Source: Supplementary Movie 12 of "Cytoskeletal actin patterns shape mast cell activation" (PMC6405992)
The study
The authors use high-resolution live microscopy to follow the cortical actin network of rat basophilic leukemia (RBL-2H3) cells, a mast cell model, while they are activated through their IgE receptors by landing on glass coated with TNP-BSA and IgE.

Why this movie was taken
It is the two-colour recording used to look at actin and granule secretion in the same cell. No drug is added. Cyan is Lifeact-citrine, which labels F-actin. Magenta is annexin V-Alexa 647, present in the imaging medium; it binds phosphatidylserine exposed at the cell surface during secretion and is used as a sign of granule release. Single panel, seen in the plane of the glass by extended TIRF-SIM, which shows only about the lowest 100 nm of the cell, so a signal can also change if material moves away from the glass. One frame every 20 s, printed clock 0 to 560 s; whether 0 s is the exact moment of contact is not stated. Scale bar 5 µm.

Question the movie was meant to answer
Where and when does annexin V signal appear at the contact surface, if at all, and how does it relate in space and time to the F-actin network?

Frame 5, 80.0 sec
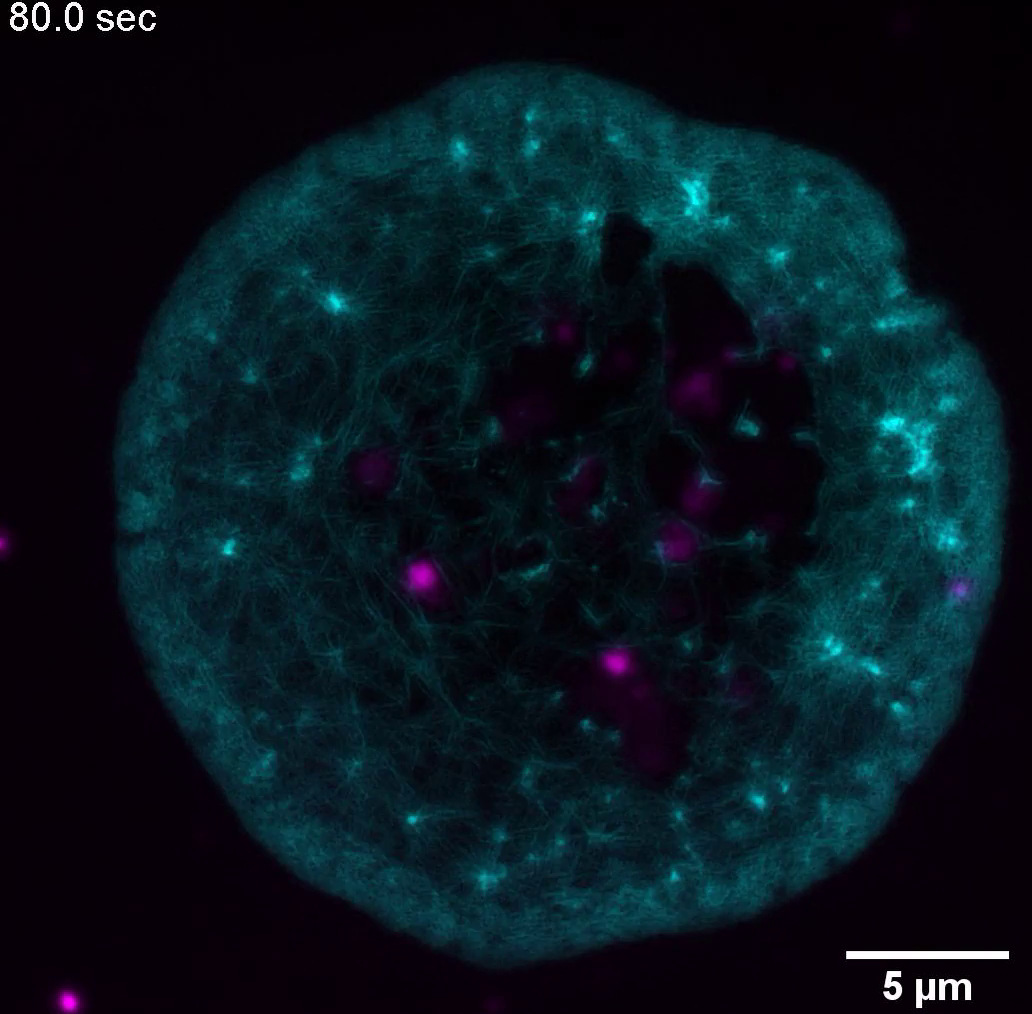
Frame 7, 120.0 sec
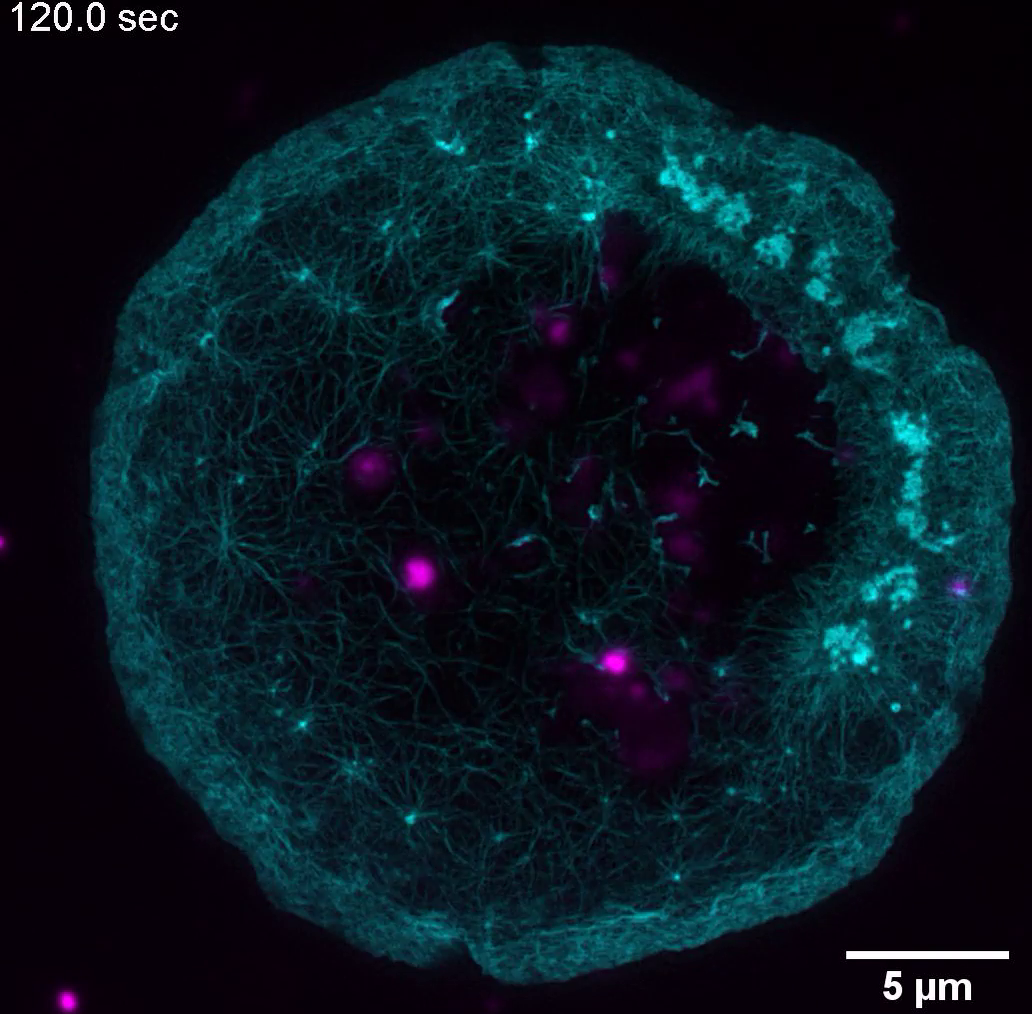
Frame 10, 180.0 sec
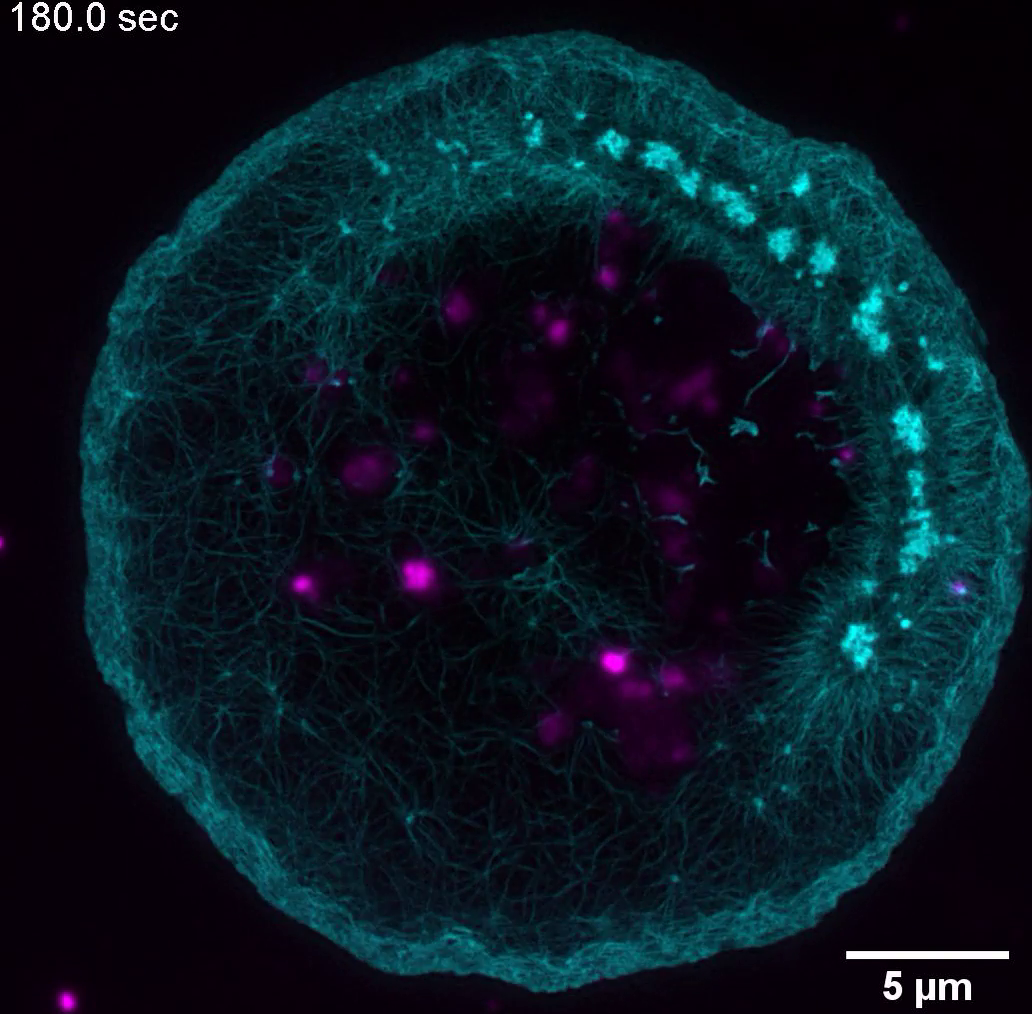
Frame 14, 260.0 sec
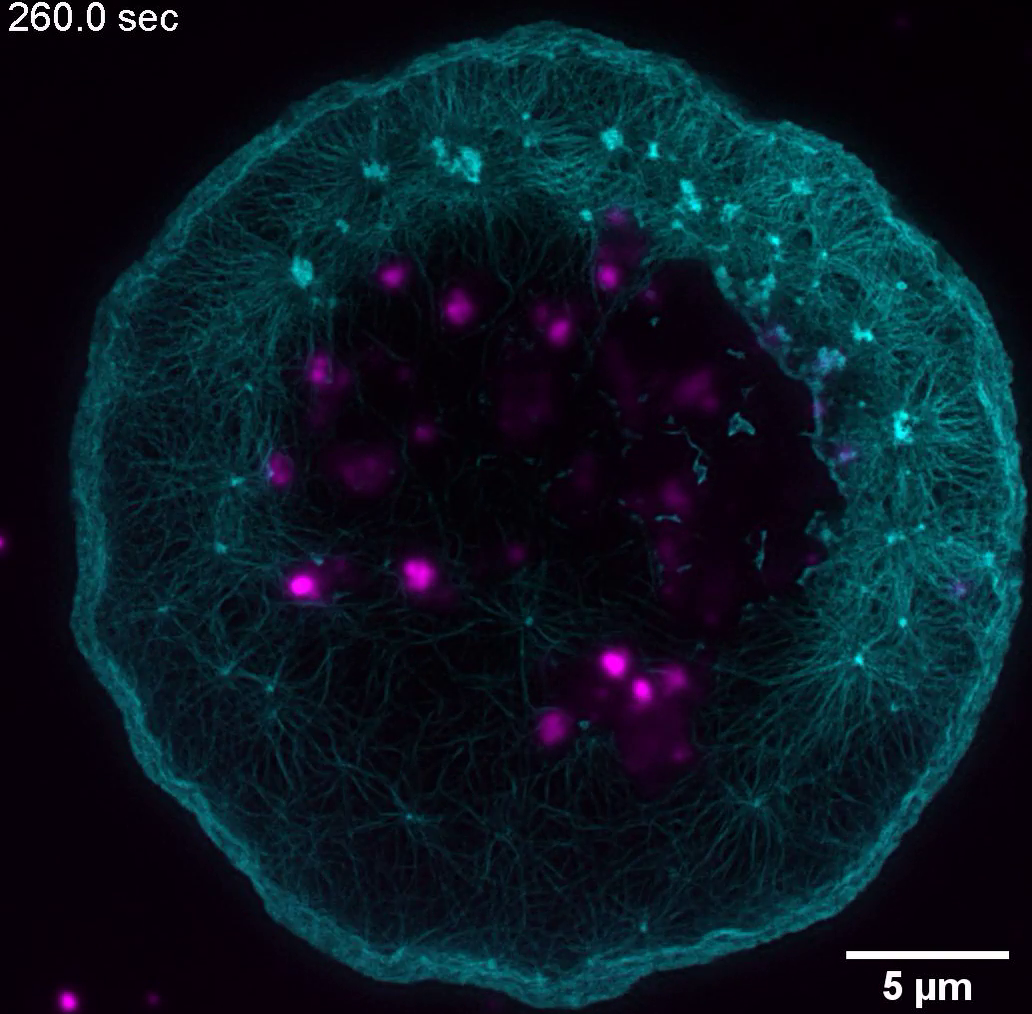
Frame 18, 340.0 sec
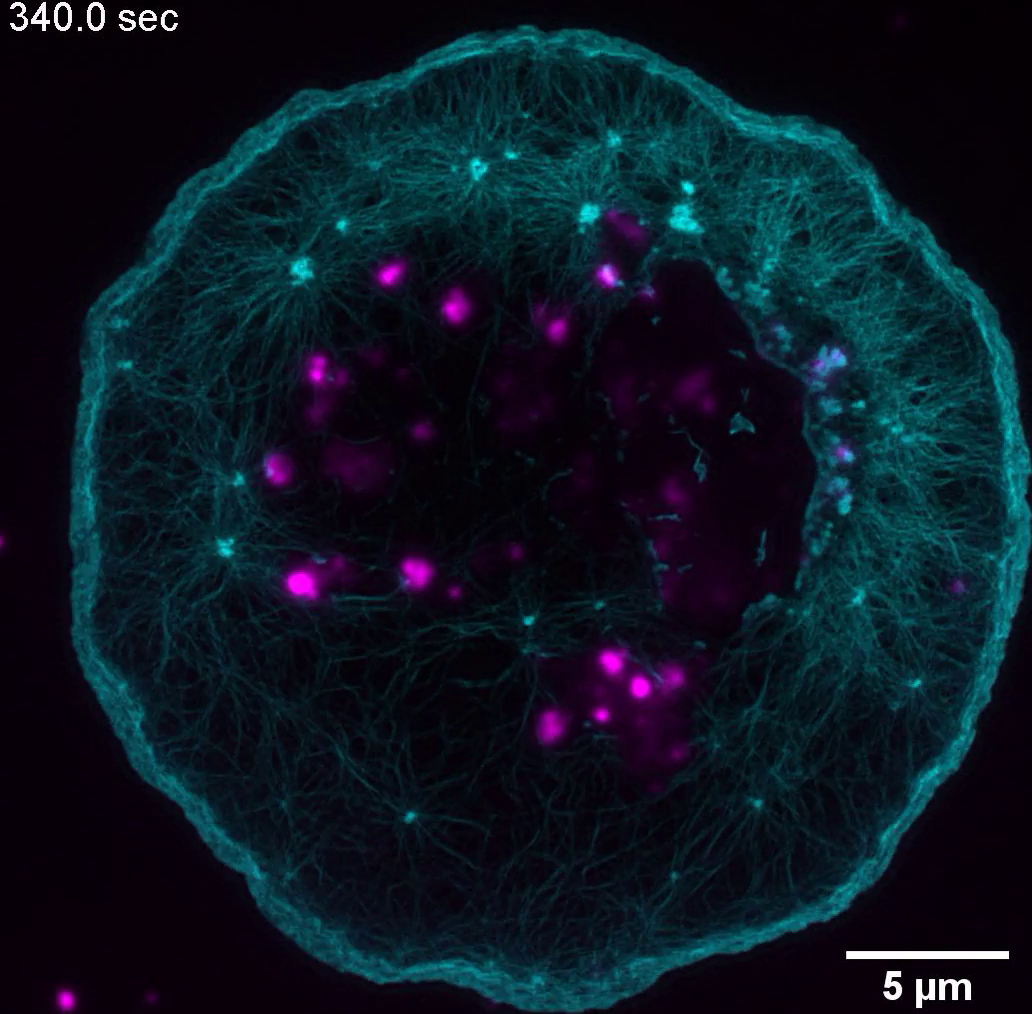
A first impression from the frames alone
Annexin V haze fills whole actin-free gaps out to their edges, unlike point-like granule fusion. Seen: from about 60-80 s a weak, sheet-like annexin V signal takes on the outline of some gaps, most clearly beside the lower lamella. Later the large cleared zone looks faintly labelled up to its actin border and slightly brighter than bare glass. The compact spots sit on or beside this haze. Inference: phosphatidylserine may be exposed across the whole actin-free membrane patch, for example by a scramblase or by lipid spreading from fused granules and stopped at the actin border. Otherwise the probe may be held in a fluid pocket under raised membrane. In either case the annexin V signal would mix two sources, and only the spots would be candidates for granule release.

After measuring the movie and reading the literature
Some actin-free gaps gain faint annexin V
In one activated mast cell, a few patches of the underside that lost their actin skeleton, but not all of them, gained a weak, spread-out annexin V signal in addition to the bright spots taken to mark granule release.

The tests that would settle the mechanism (an inert dye, a granule marker, a scramblase block, raw data, a second cell) cannot be run on this material. What follows concerns one cell.

When a mast cell lands on an IgE-coated surface, its underside loses parts of its actin cortex. The source paper takes annexin V there as a sign of granule release. The first reader saw a weaker signal filling whole actin-free gaps.

A spread-out signal exists, but in fewer places than claimed. With bright spots masked, 2 of 7 gaps exceeded glass by three levels at frame 4, 2 of 5 at frame 6, 3 of 9 at frame 8, and 3 of 3 at frame 29. The clearest is the lower gap: actin is gone by frame 5 and annexin climbs from 7-8 to 29 by frame 8, with glass at 5-7 and actin-rich controls at 5-7; 93-100% of its spot-free area is above glass in frames 4-14. The large zone stays at glass level until frame 10 and reaches about 14 late, when near glass has itself risen to 9.

Spot blur does not explain the lower gap: an isolated halo is nearly spent by 28 px, and actin-rich pixels equally far from spots lack the signal. Compression does not create it. Its border follows the actin border sharply at the lower gap, softly at the top of the large zone.

Actin loss alone is not sufficient. Most early gaps were unlabelled, and 30 of 203 cleared tiles never labelled. Of 173 that did, 143 labelled after clearing, 7 together and 23 before; the median lag is 140 s, or 60 s with a lower threshold. Sequence is not cause.

Bare glass sees the probe through the full evanescent depth, so a gap well above glass should hold bound probe; this is inference, about 60% likely. Phosphatidylserine is the expected ligand, untested. Patchiness and lasting differences within one zone leave granule lipid, scramblase, and trapped vesicles or debris open. A TIRF study warns that diffuse annexin V may be unresolved vesicles.

The paper reports annexin-rich areas inside the actin ring and a rise after ~1 µm openings; dim patches are visible in Fig. 4a but not described. An osteoclast preprint pairs cortex-detached areas with phosphatidylserine-rich regions, in the opposite order. What is left as new is a weak second annexin V component over some larger gaps of this cell. Movie 13 is the same recording, so there is no repeat. The practical caution stands: total annexin V here need not equal granule count.

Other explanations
(a) Unbound annexin V in a fluid pocket, alone: about 10%. For: right part of large zone sits at glass level in frames 4-10, and late excess there is only about 5 levels over risen glass. Against: lower gap far above glass.
(b) Blur or scattered light from bright spots: about 8%. For: glass creeps up 2 levels, top edge of the large zone is soft, lower gap is crowded with spots late. Against: lower-gap haze about 90 px from the nearest bright spot in frames 4-6, distance-matched actin-rich pixels lack it.
(c) Unresolved PS-positive vesicles or granule debris under the cell: about 20%. For: patchy and mottled, subset of gaps only; PMC13236760 warns that diffuse TIRF annexin V may be unresolved vesicles. Against: smooth early filling of the lower gap. Not separable here.
(d) Compression artefact: under 3%.
(e) Variant of the bound reading: PS or annexin V first, cortex loosened second. Disfavoured by 143 of 173 labelled tiles in the other order, not excluded by the 23 that run this way.

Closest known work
Nearest: PMC6405992 (source, opened): actin opening first, annexin V rise second, inside the actin ring. New here: a weak spread signal over larger gaps, in a subset of them, measured against glass and actin-rich membrane.
PMC12312182 (opened, abstract only; osteoclast preprint): cortex-detached areas lie preferentially in PS-enriched regions, and extracellular annexin A5 enhances PS exposure. Same pairing; other cell, opposite proposed order.
PMC13236760 (opened): TIRF annexin V puncta in HEK cells are vesicles; diffuse signal may be unresolved puncta. Same probe and optics, other stimulus, no actin gaps.
PMC8007931 (opened, review): repeats the ~1 µm opening, describes compound exocytosis; no haze in the passages read.
PMC8330931 (opened, passages only): granule fusion changes NK synaptic membrane; loose analogue for lipid spread.
PS exposure by activated mast cells is established knowledge; original papers not opened.

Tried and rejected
Compression as cause: rejected. Spot halo as sole cause: rejected for the lower gap, less firmly for the late large zone. Free fluid alone: rejected for the lower gap only, if the display is monotonic. 'All actin-free gaps are filled from 60-80 s': rejected, 2 of 7 at frame 4. 'Any actin-poor area is labelled': rejected. My first lag estimate used only tiles that later labelled (156); replaced by the unselected count (203). Nine literature searches found no sheet-like annexin V over actin gaps in mast cells; they cover openly licensed titles and abstracts only.

